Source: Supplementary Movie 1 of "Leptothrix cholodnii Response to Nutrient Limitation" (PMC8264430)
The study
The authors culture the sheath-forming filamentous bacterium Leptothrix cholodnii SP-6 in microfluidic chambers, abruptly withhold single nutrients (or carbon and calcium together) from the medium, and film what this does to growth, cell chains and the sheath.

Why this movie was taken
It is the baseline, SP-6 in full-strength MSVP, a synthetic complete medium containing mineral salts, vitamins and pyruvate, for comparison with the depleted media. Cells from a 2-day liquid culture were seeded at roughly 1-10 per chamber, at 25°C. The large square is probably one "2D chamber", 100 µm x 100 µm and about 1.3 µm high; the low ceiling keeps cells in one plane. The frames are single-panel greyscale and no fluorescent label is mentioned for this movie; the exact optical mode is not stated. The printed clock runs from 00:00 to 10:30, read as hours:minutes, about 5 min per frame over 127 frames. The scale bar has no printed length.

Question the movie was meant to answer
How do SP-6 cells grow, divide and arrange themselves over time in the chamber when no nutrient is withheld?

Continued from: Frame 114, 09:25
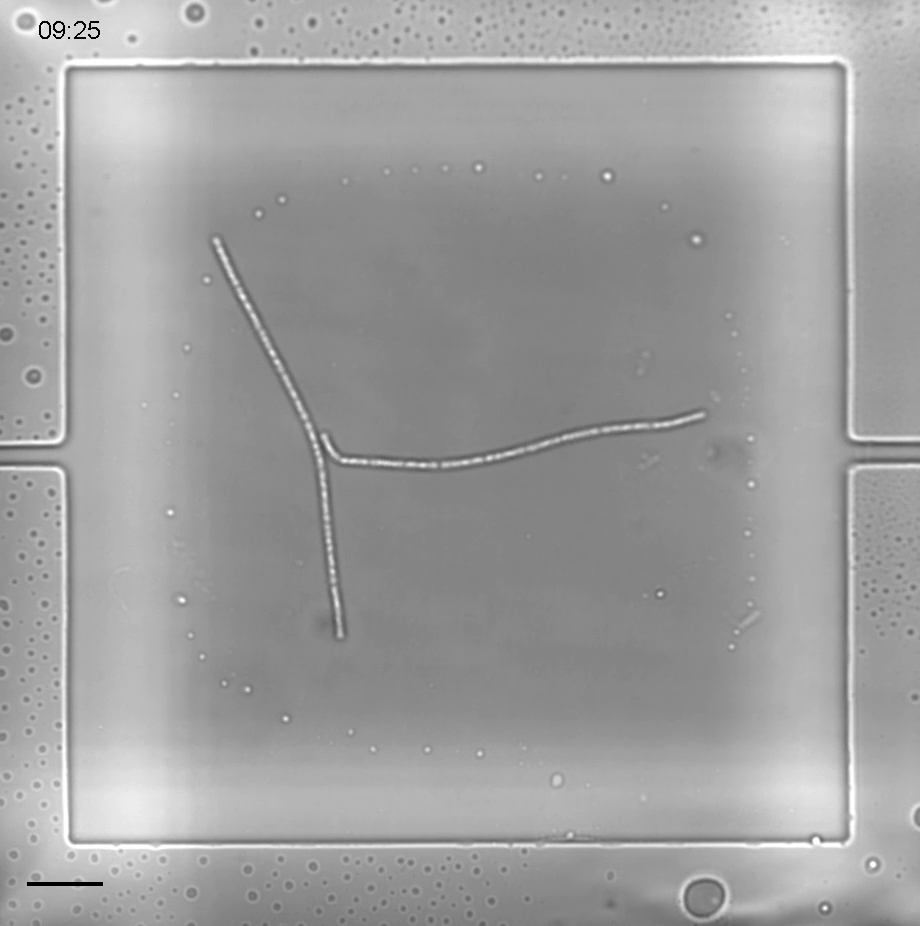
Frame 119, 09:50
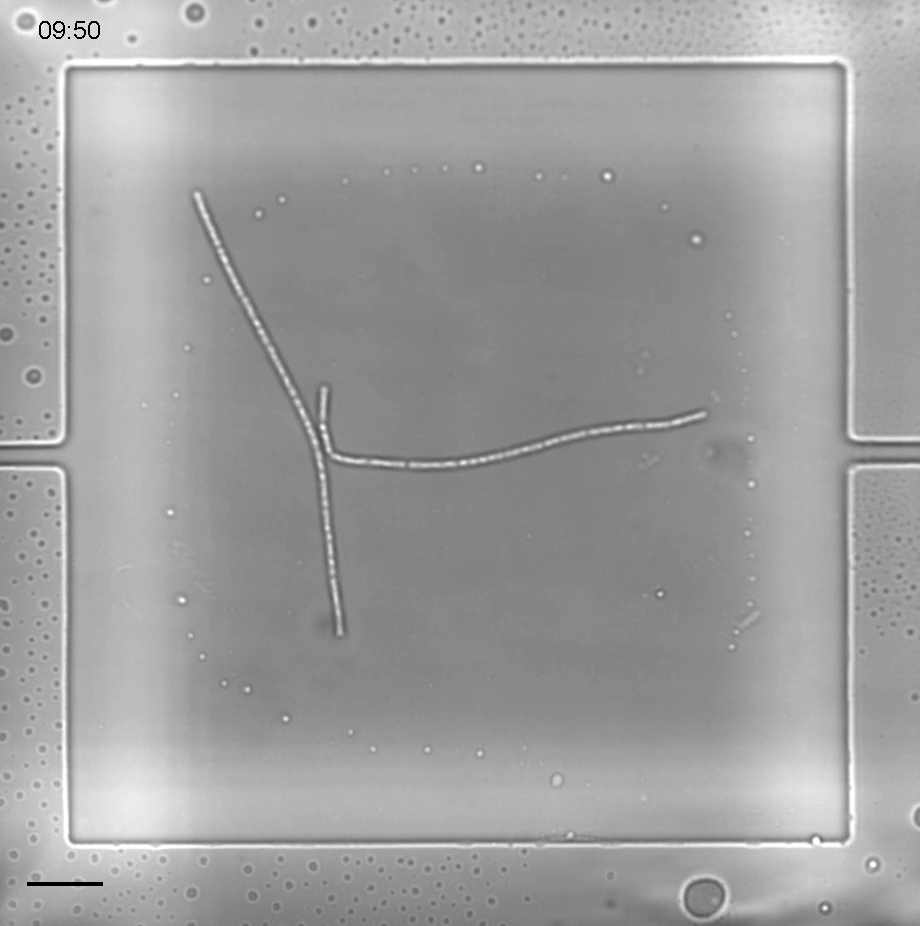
The channel-side filament keeps feeding cells around a sharp corner where it meets its neighbour, yet its leading tip peels away instead of staying alongside. The part beyond the corner grows from about 4 to 9 µm, and from about 09:30–09:35 the outermost 4–5 µm visibly diverges, leaving contact near the corner. Any adhesion between the filaments at the tip is therefore weak or brief. The bent chain's stiffness, tending to straighten its leading cells, probably helps free them.

The off-centre septum moves inward about 4 µm while the outer end, which had been pushed outward, now stays put. Growth along this chain can thus account for the roughly 6 µm tip advance without dragging by the neighbour, weakening that part of the earlier steering explanation.

The neighbour also advances its upper pole about 6 µm, with its lower pole still held. Each chain lengthens about 11%, implying doubling in 2.6–2.8 h. Both filaments are thus still growing more slowly than earlier, and the neighbour, which was never blocked, slows just as much as the folded chain. Neither chain breaks, and the faint rod is unchanged.

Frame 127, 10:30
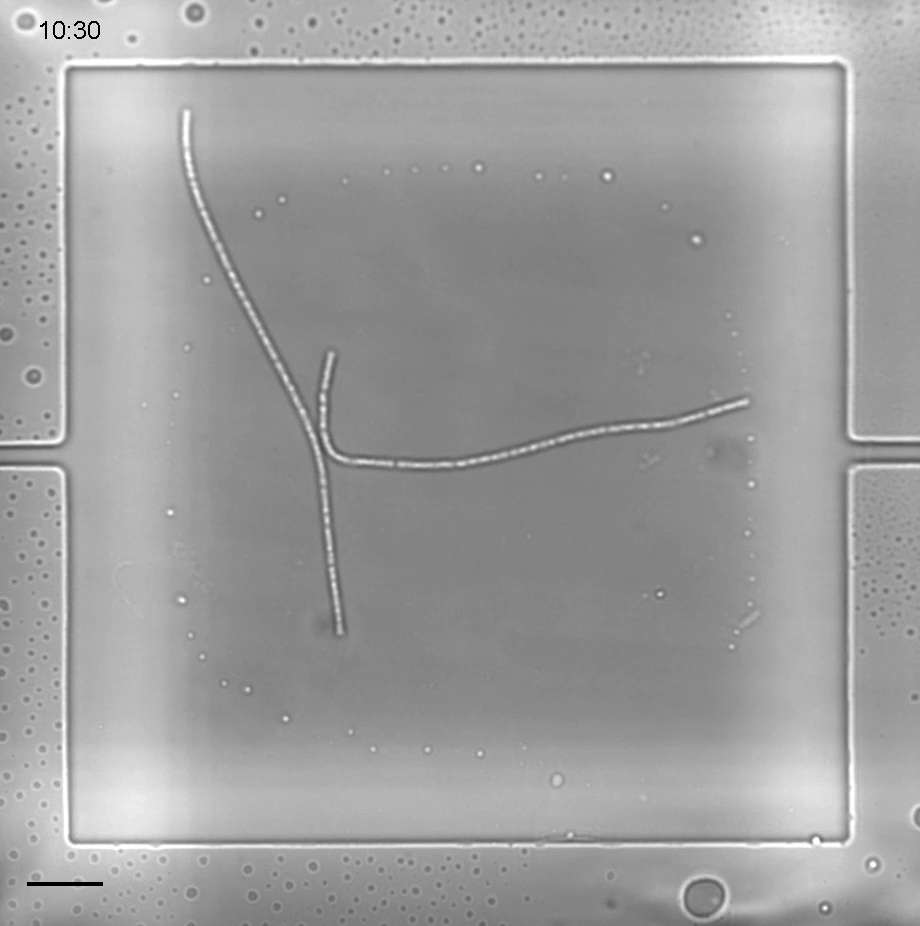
Both filaments reach the end of the movie unbroken and still growing, but more slowly. They lengthen about 18%, to roughly 68 and 72 µm, implying doubling in about 2.8 h, compared with 2.0 h at 03:00–05:00. Because both chains slow alike and by degrees, beginning hours before they met, a shared influence such as local oxygen or nutrient supply is more likely than the collision, but the cause is not shown.

The channel-side chain now extends mostly outward. Its outer end moves steadily about 5.5 µm toward the channel, while the off-centre septum moves inward only about 1.5 µm. Resistance at the corner probably diverts growth toward the freer end, so the outer end's pause at 09:50 was temporary. The corner also rounds, spreading bending over more cells, and the tip continues away from its neighbour.

The neighbour's lower pole stays held as its upper tip advances about 11 µm, curving toward the upper wall before touching it, for unclear reasons. Its first septa still sit at one-quarter, one-half and three-quarters of the filament, so all its parts have grown at nearly the same rate. Overall, two founders make just over four length doublings without releasing daughters; the faint rod never visibly grows, and no sheath is resolved.

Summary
Leptothrix cholodnii SP-6 grows by adding wall along each rod, dividing across the long axis and keeping the daughters joined, so one cell becomes a filament. Of three founders at 00:00, one stayed attached, one roamed (possibly by swimming: it crossed about 63 µm between 00:30 and 00:35) before holding to the surface at about 01:00–01:10, and a faint one never visibly grew. The two active founders lengthened slowly from the start, from 3.7 to 4.4 µm in 70 min, then sped up. A probable midcell septum was clear at 02:30–02:35.

Both then lengthened nearly exponentially, doubling in about 2.0 h between 03:00 and 05:00. Growth slowed gradually and alike in both, to about 2.3 h by 07:40 and 2.8 h by 10:30, when the unbroken filaments measured roughly 68 and 72 µm. One chain kept its lower pole almost fixed and pushed the other pole forward. The other slid, slipped and regripped. Each chain moved along its own fixed line, later cells following where the tip had gone. The first bent aside from about 06:45–07:00; the second struck it at about 09:05, was pushed backward, folded and peeled away. No sheath was resolved, so what holds the cells together, fibrils or incomplete wall splitting, is not shown.

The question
With no nutrient withheld, two of the three founders each grew into one unbranched filament, making just over four length doublings without visibly releasing a daughter. The Y-shaped arrangement at 10:30 is two filaments touching, not branching. The movie answers clearly for growth and arrangement: 01:50, 02:55, 06:20 and 10:30 show elongation, and 09:05–10:30 show collision and folding. It answers partly for division: in one chain, probable septa appear at the middle (02:35) and then at the quarter points (05:00–06:10), and keep those relative positions to the end, so growth is spread evenly along the filament. This fits earlier work in which L. cholodnii cells divided regardless of their place in the sheath (cited in PMC5037351). The other chain's first septum is off-centre, and later boundaries are too faint to count every division. Sheath formation is not answered; sheaths of this strain in this medium are thin and nearly transparent (PMC4929540). Two growing founders in one chamber are too few to define typical behaviour.

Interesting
1. Both chains threaded new length along stationary lines, within about 0.1 µm, even while one slipped back and forth, and the other kept its lower pole nearly fixed for over nine hours. Fibrils or a sheath glued to the surface may act as a guide, or contacts may simply resist sideways motion; the old pole may hold a lasting adhesive. The motion is clear, its cause uncertain. In the same paper's sodium-omitted movie, four chains also kept one pole within about 2 µm for nearly ten hours, so this is not peculiar to one cell. Fibril staining, adhesion-deficient mutants and less sticky chambers would test this.

2. After collision, the tip peeled away within about 25–30 min. Young leading cells may carry too little adhesive, or chain stiffness may overcome weak adhesion. Confidence is high for the peeling, low for the cause. Filming many collisions between young and old segments, with fibrils labelled, would help.

3. Both filaments slowed together from about 05:00, hours before they met, so the collision did not start it. Local oxygen or nutrient supply is possible, as is a physiological shift with filament age; light exposure could contribute. Confidence is high for the slowing, low for the cause. Changing flow or oxygen, reducing light and using chambers with different cell numbers would separate these.

